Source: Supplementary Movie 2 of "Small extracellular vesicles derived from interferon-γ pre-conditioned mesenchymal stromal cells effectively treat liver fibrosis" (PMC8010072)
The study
The authors collect small extracellular vesicles (sEVs) from human adipose-derived mesenchymal stromal cells, either untreated (sEVs) or pre-treated with interferon-γ (γ-sEVs), and test what they do to mouse macrophages and to mice with liver fibrosis.

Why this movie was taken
It is the phagocytosis assay in culture. Macrophages grown from mouse bone marrow express DsRed (red). They were incubated for 120 min with vehicle (PBS), sEVs or γ-sEVs (5 µg/ml), then given pHrodo Green Zymosan particles, which become green fluorescent after being phagocytosed, and imaged by confocal microscopy. Three columns, labelled: Vehicle, sEVs, γ-sEVs. The top row appears to be a merge of transmitted light, red and green; the bottom row appears to be the green channel alone for the same fields (the row layout is not stated). The printed clock runs from 00 to 79 min, about 1 min per distinct frame; the methods state imaging every 30 s for 90 min. Scale bar 50 µm.

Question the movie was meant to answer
Does the green particle signal in the macrophages change over time, and does it differ between the three treatments?

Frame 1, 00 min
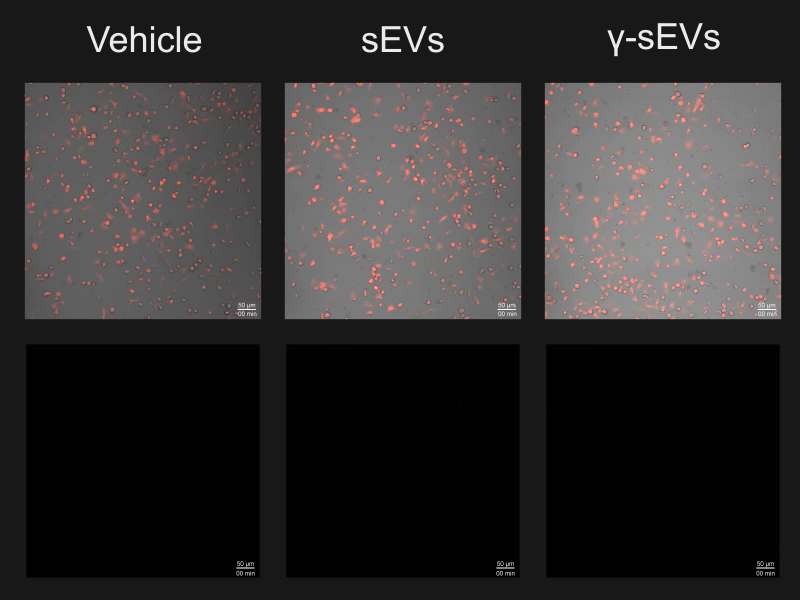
The macrophages are at the starting line: they have met the zymosan, but almost none of it yet sits in an acidic compartment. DsRed marks cells throughout all three fields, some compact and round, others flattened or elongated on the substrate, while the pHrodo channel is essentially dark apart from a few barely detectable specks in the two vesicle-treated fields, too few to count as a treatment difference.

Zymosan is yeast cell wall, rich in β-glucan. In other work, macrophages bind it through receptors such as Dectin-1, wrap it in an actin-driven cup and seal it into a phagosome, which proton pumps and fusion with endosomes and lysosomes then acidify. pHrodo brightens as pH falls, so its signal will report uptake plus phagosome acidification; particles merely bound outside should stay dim. The dark, DsRed-free clumps in transmitted light are possibly zymosan aggregates, though debris would look similar.

The experiment asks whether two hours with stromal-cell vesicles, or with vesicles from interferon-γ-primed cells, has changed how fast or how much macrophages engulf. Cells are unevenly spread, crowded in one part of the γ-sEV field, so total signal will need to be judged against cell number.

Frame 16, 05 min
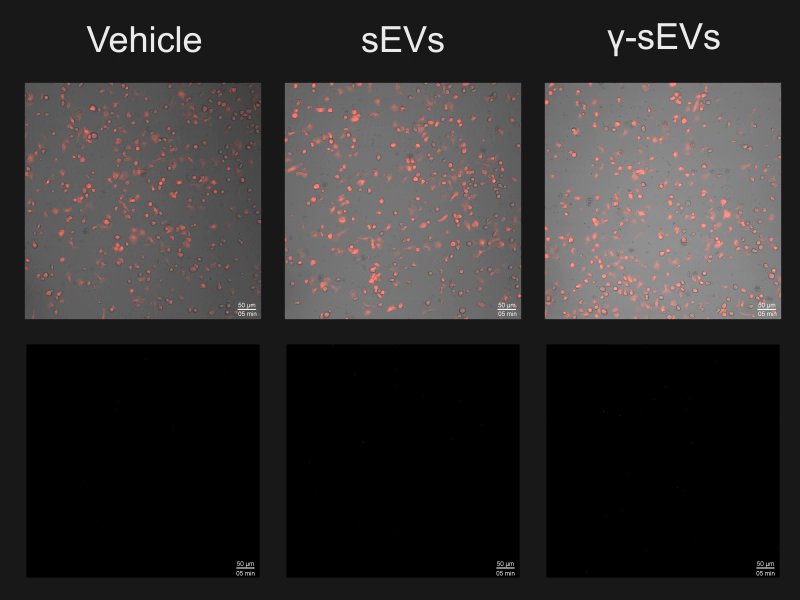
The macrophages are still in the lag before phagosomes become strongly acidic, though the first particles are probably starting to cross it. The pHrodo channel stays almost dark. The vehicle field shows its first few faint specks, while the sEV and γ-sEV fields hold about a dozen and about twenty, some of them in the places already marked at 00 min. Each is only a few micrometres across, so it could be one zymosan particle (roughly 3 µm) or a tight pair, but not a whole loaded cell. The vesicle-treated cells may have a head start, but the specks are too few and too dim to rank the treatments.

A delay like this fits the sequence of steps: particles must settle, be bound and be enclosed before proton pumps can lower the pH around them. In other macrophage studies, sealing and acidification together take several minutes to tens of minutes.

Most DsRed cells hold their positions, so they are probably sampling particles within reach rather than migrating to them. Their DsRed area is already slightly larger than at the start, most likely because cells are flattening onto the substrate, although a small focus shift would look similar. Engulfment itself cannot be resolved at this magnification.

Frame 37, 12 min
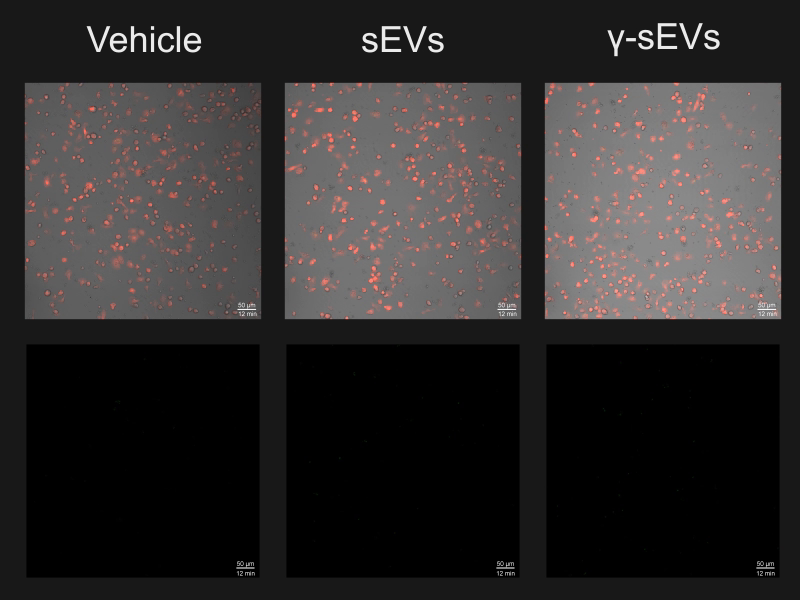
The first macrophages are now probably carrying zymosan into acidifying phagosomes, but only a small minority of cells. The pHrodo specks have gone from a handful to perhaps one or two dozen in each vesicle-treated field, while the vehicle field has gained only a few, and all remain faint. Several specks seen at 05 min are still in nearly the same places, which fits particles held in or on slow-moving cells better than free-floating ones.

Scattered single specks suggest that cells cross the threshold one by one, probably depending on when each met a particle and how fast its phagosome acidified. The lead of the two vesicle groups is a hint rather than a result: counts are small, the γ-sEV field has a crowded region, and the two vesicle types cannot be separated. Faster binding, faster engulfment or stronger acidification could each produce it.

The DsRed cells show no collective migration, but they do look broader: the DsRed area has grown by about a fifth to a quarter since the start in all three fields. The macrophages are probably spreading on the substrate as they meet particles, with vehicle cells doing so too, although a slow focus shift could add to this.

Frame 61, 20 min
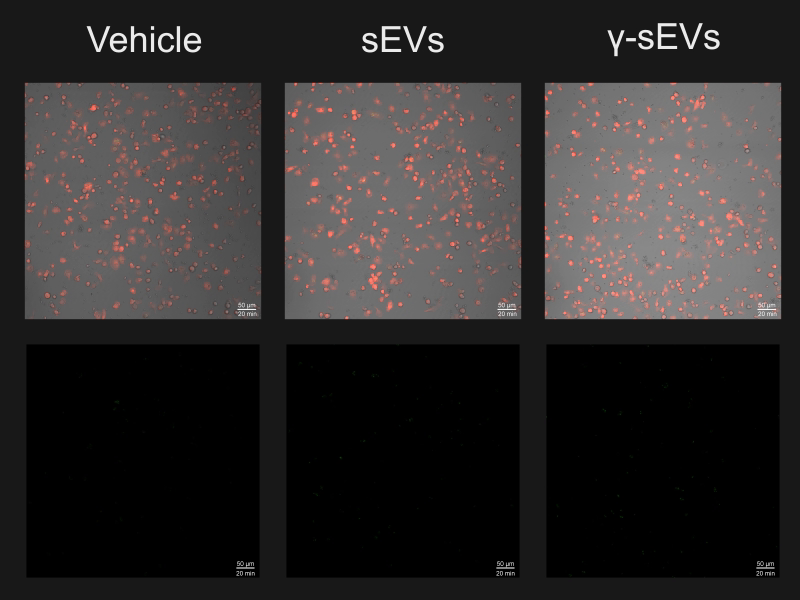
Many more macrophages are probably bringing zymosan into acidifying phagosomes, and this now includes the untreated cells. The total pHrodo signal has nearly tripled since 12 min in all three fields. The vehicle field has about twenty clear specks, while each vesicle-treated field has more than sixty and about twice the vehicle signal. The difference is larger than the difference in cell number. The untreated cells are therefore responding, but less strongly, while sEVs and γ-sEVs cannot be ranked against each other once the more crowded γ-sEV field is allowed for.

Some specks now sit in pairs or small groups about as wide as a cell, often where a single speck lay at 12 min. One macrophage may be loading several particles, or a small clump may be acidifying piece by piece. The specks remain dim, suggesting that few particles have been taken up or that their phagosomes are only mildly acidic.

The dark clumps in transmitted light change position while most DsRed cells stay put, so at least some are loose material outside cells, whether zymosan or debris.

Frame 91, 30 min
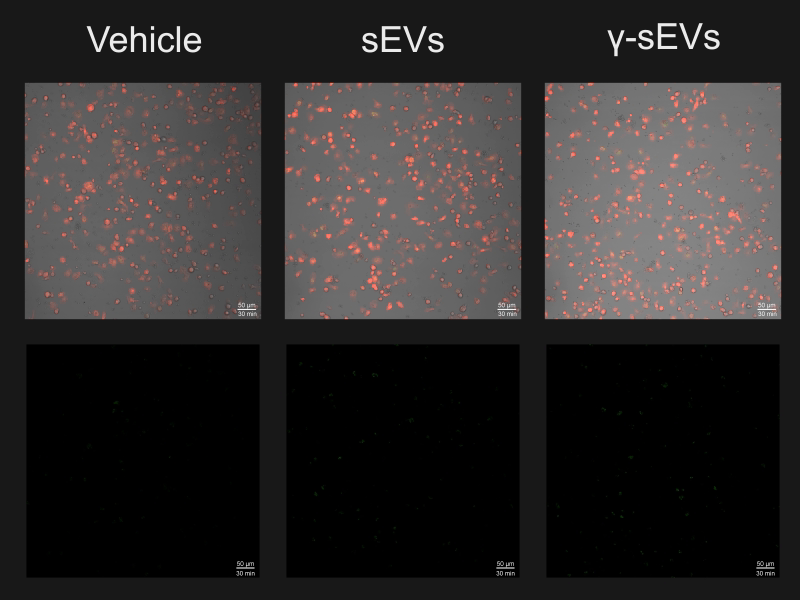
The macrophages that took up zymosan early are deepening their acidic load, and many further cells join in. The pHrodo signal has doubled since 20 min in all three fields. Many specks persist in nearly the same places and brighten, including a small cluster in the vehicle field, and the share of DsRed cells with signal has also grown by more than half. Almost all pHrodo signal lies on DsRed, although DsRed covers only about a fifth of each field, which is strong support for particles being in or on macrophages rather than loose between them.

Brightening in place fits phagosomes maturing as proton pumps work and, as known from other macrophages, lysosomes fuse with them. The same cell taking up further particles would look similar at this magnification.

Most cells remain unlit. Both vesicle-treated fields hold at least twice the vehicle signal. The γ-sEV field has somewhat more in total than the sEV field, but it also has more cells, and per cell the two are nearly equal. Most DsRed cells stay within a few micrometres of their earlier positions, so uptake still appears local.

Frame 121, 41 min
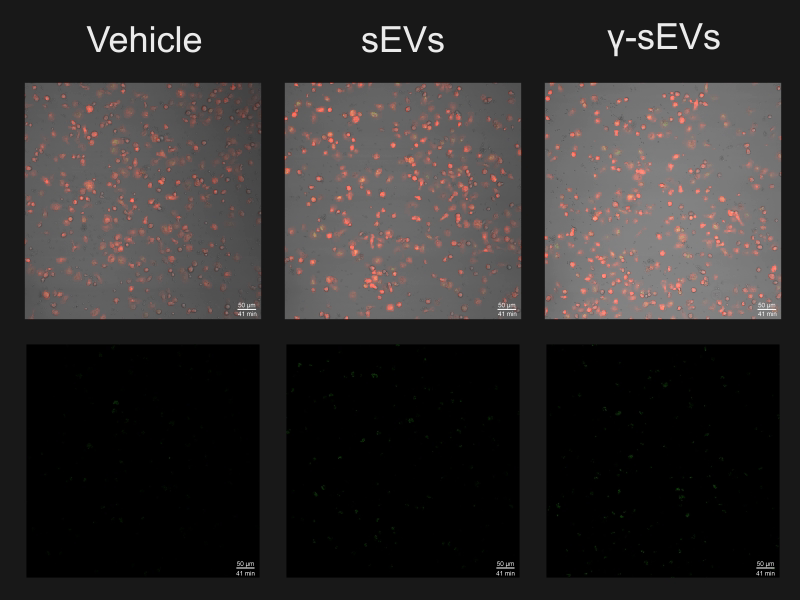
All three groups of macrophages keep adding zymosan to acidic phagosomes, and the absolute gap between vesicle-treated and vehicle cells widens. Since 30 min the pHrodo signal has risen by about 70% in both vesicle fields and by about two thirds in the vehicle field. The untreated cells are therefore climbing in near proportion from a lower level, not standing still: their small cluster brightens and a dozen or so dim groups appear. The vehicle field has many DsRed cells, so a shortage of macrophages does not explain its weaker signal, although its dimmer DsRed leaves room for a focus or illumination difference.

Many of the brighter specks lie where signal already stood at 30 min, some now as cell-sized groups, and a few sEV-treated cells show mixed DsRed and pHrodo signal in the merge. This fits early eaters acidifying their cargo further, taking up more particles, or both. One flattened sEV-treated cell already carries its signal as a small arch.

In the γ-sEV field the specks are spread well beyond the crowded region, so crowding alone does not explain them. Its total stays about a quarter above the sEV field, much as at 30 min, and most of that margin goes with its larger cell number.

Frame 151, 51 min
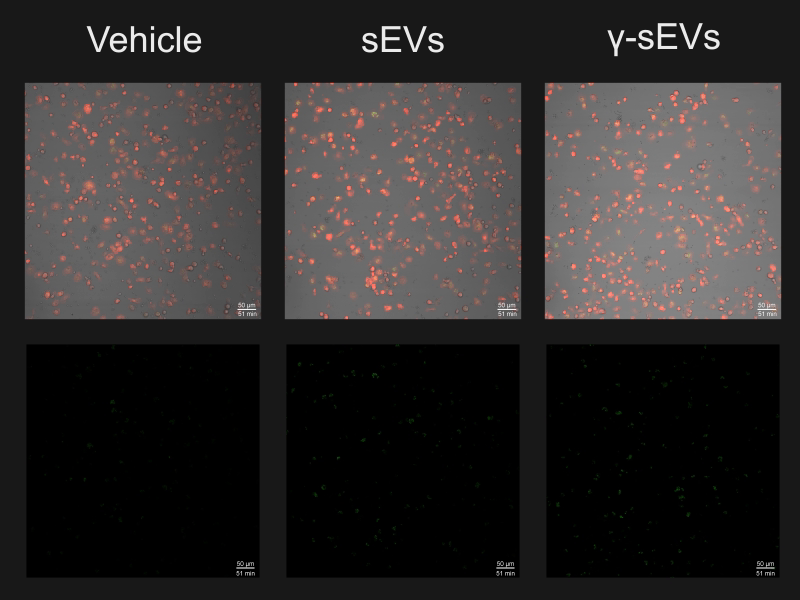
The macrophages keep adding zymosan to acidic phagosomes, steadily and without a burst, under all three treatments. Since 41 min the pHrodo signal has grown by a little over two fifths in the vehicle field and by slightly more in each vesicle field. The vehicle cells therefore keep pace in proportion while remaining at less than half the vesicle level. Most of the gain in the vesicle fields comes from places already lit, whereas about half of the vehicle gain comes from new dim specks. The γ-sEV field keeps a total about a quarter above the sEV field, but has more cells, so a real difference between the vesicle types is still not established.

The early vehicle cluster does not brighten over this interval and dips briefly while it shifts by several micrometres, so its cell is probably beginning to move, with a change of focus or a loss of neighbouring signal from view. The rest of the vehicle field rises meanwhile, so the pause belongs to that cell and not to the treatment.

One sEV-treated cell holds its signal in a curved, cell-sized group that persists through the interval, probably several phagosomes packed around the nucleus or along one side of the cell. Most DsRed cells shift only locally, so differences in long-range migration are unlikely to explain the gap, though binding, engulfment and acidification remain inseparable.

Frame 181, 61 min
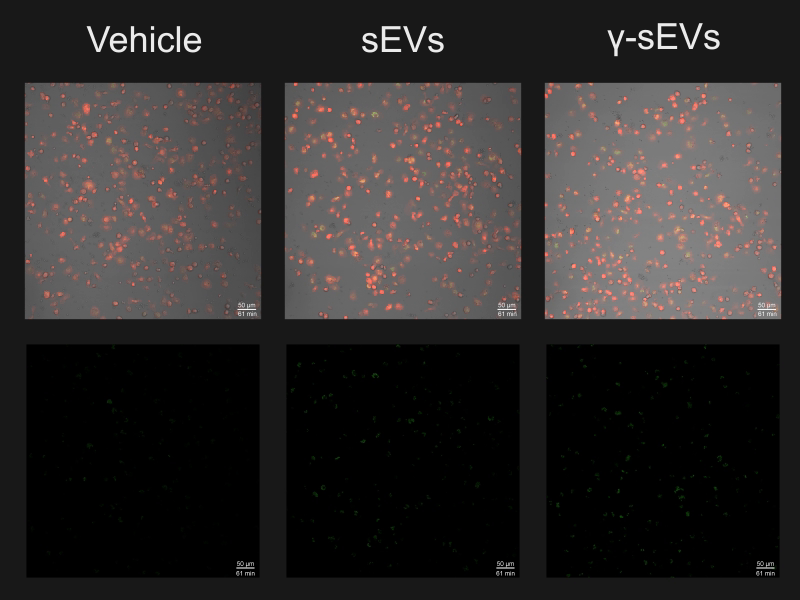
The macrophages are still building their acidic zymosan load at an undiminished rate, with a gain of about a third since 51 min under all three treatments. In both vesicle fields more than four fifths of the new pHrodo signal appears where cells were already lit, and the groups become both brighter and broader. That fits loaded cells adding particles as well as acidifying them further. The signal persists rather than flashing and fading, so the loaded phagosomes apparently stay acidic for tens of minutes.

In the sEV field the curved group is still there, and a second cell whose signal was a crescent now shows a closed ring about 15 µm across. DsRed fills the hollow and seems to reach slightly beyond the ring, so particles gathered around the nucleus fit better than particles bound around the cell edge, though the resolution is marginal.

The vehicle cells remain below half the vesicle level but rise in proportion. Their early cluster brightens again as it shifts along with a patch of DsRed, so its earlier pause was not a loss of acidity. The sEV and γ-sEV fields gain by nearly the same factor, so a γ-sEV advantage is no clearer.

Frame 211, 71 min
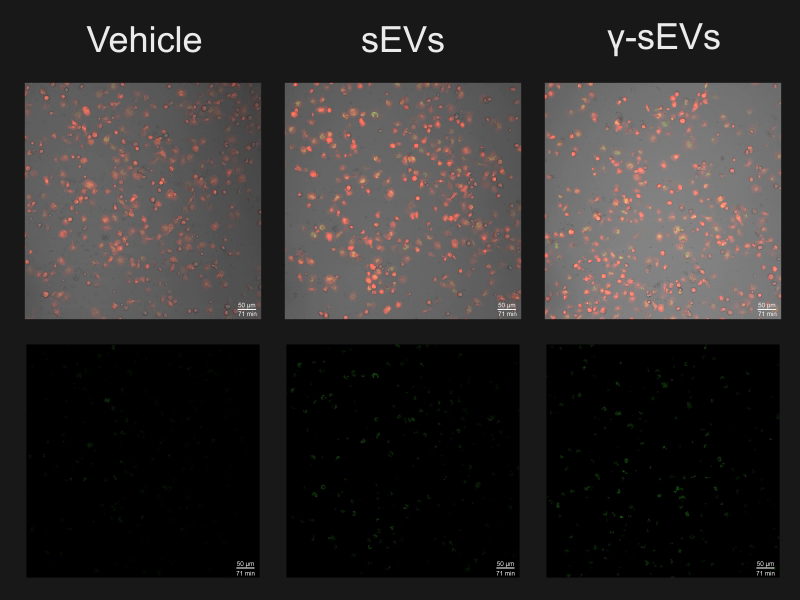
The macrophages go on adding to their acidic zymosan load, with no sign of levelling off. The pHrodo signal rises by about a quarter from 61 min in all three fields, at a rate as high as at any earlier time. In the vesicle fields nearly all of the gain lies in groups that were already lit, while the vehicle field still recruits some new dim ones. The two sEV-treated cells with arc-like and ring-like signal keep it and brighten, which suggests stable loading rather than passing contact with particles.

A single phagosome should not keep brightening for so long. In human macrophages given yeast labelled with a pHrodo dye, most internalised particles acidified rapidly and stayed acidic for at least 90 minutes [PMC9538179]. The sustained rise here therefore probably reflects repeated uptake by the same cells, with late-entering particles still acidifying, more than slow acidification of the first ones.

The vehicle cells continue to gain but are spread thin. Their total signal has now reached about what the vesicle fields held at 41 min, but in many dim groups and with few bright ones, and it grows at about half the rate the vesicle fields had at that level. A brief delay therefore does not explain the gap; fewer particles taken up per cell, weaker acidification or both could. The two vesicle treatments remain too close to rank.

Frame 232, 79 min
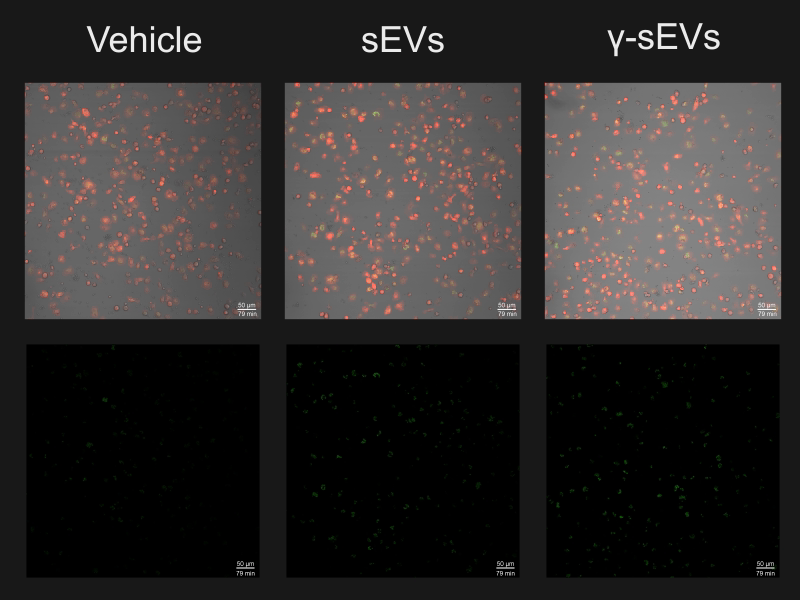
The macrophages end the movie still loading. From 71 to 79 min the pHrodo signal rises by a further tenth or so in all three fields, close to the earlier pace, with at most a slight slowing in the γ-sEV field. Most groups in both vesicle fields keep their places and brighten, including the arc-like signals in the sEV field, and there is no widespread fading, so phagosomes are holding their low pH. Neither particles within reach nor cell capacity has clearly run out.

The vehicle cells also keep gaining, and their early cluster is now at its brightest and about 30 µm from where it stood at 41 min, still on a DsRed patch. They do not catch up. Over the whole movie the three fields follow nearly the same time course, each reaching half of its final signal at about 48–50 min, but the vehicle field ends at about 45% of the sEV total and about half per cell. The γ-sEV field ends about a fifth above sEVs in total but less than a tenth above per cell, so the two remain inseparable.

Because the vesicles were given two hours before zymosan, they probably primed the cells, perhaps through altered receptors, actin signalling or phagosome maturation. The shared time course suggests more uptake or acidification per cell rather than an earlier start. This assay cannot say which, and one field per treatment needs replicates.

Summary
Macrophages bind zymosan, enclose it in phagosomes and acidify them, and pHrodo reports the combined result of uptake and acidification. At 00 min DsRed macrophages were present in all three fields, but pHrodo was almost dark. Faint specks appeared by 5–12 min, while the DsRed area grew in every field, probably as cells spread. The signal then climbed without a burst: it doubled from 20 to 30 min and rose steadily from about 40 min to the end, with no plateau. Nearly all of it lay on DsRed cells. In the vesicle-treated fields later gains came mostly from cells already lit, fitting repeated uptake, further acidification or both. Vehicle cells rose in proportion but stayed dimmer. At 79 min many cells still carried no obvious signal beside neighbours holding cell-sized groups. Most macrophages moved only a few micrometres in ten minutes. The vesicles, given two hours beforehand, probably primed uptake, acidification or both, but the mechanism is not visible.

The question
Yes, pHrodo signal rises over time in all three treatments, and it rises more after either vesicle treatment. The frames at 00 and 12 min show the dark start and first specks; 41, 61 and 79 min show the gap. At 79 min the vehicle field holds about 45% of the sEV total, roughly half per cell. That is about what the vesicle fields held at 41 min, but spread over many dim groups. γ-sEVs end about a fifth above sEVs in total, but less than a tenth per cell, so they cannot be ranked.

The movie therefore answers the question partly: clearly for the rise, suggestively for vesicles versus vehicle, and not for γ-sEVs versus sEVs. It shows one field per treatment, with uneven cell density. DsRed is also dimmer in vehicle, though by less than the pHrodo gap, and there is no control blocking engulfment.

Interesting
First, the three fields share almost the same time course, reaching half of their final signal at about 48–50 min, and differ mainly in slope. The vesicles may raise the amount taken up or acidified per cell without shortening the lag; a detection difference between fields would also scale a curve. I am sure of the shape, not its cause. A pH-insensitive second label on zymosan, with pH calibration and replicate wells, would separate uptake, acidity and optics.

Second, some sEV-treated cells carry arcs or rings of signal. One arch is present by 30 min, and a crescent in another cell closes into a ring by 61 min. DsRed fills the ring and seems to reach slightly beyond it, which favours phagosomes gathered around the nucleus. In other macrophages, 3 µm phagosomes are carried persistently to the nucleus by dynein [PMC5719076]. I am fairly sure of the shape, less of its position. High-magnification z-stacks with nuclear and membrane labels, with and without dynein inhibition, would test it.

Third, the early vehicle cluster travels about 30 µm, one to two cell diameters, between 41 and 79 min and brightens on the way. A DsRed patch stays with it and the field does not drift, so a loaded macrophage is probably crawling with its cargo, while most neighbours barely move. Confidence is moderate, because transfer to a neighbour cannot be excluded. Tracking cell outlines at higher magnification would decide.

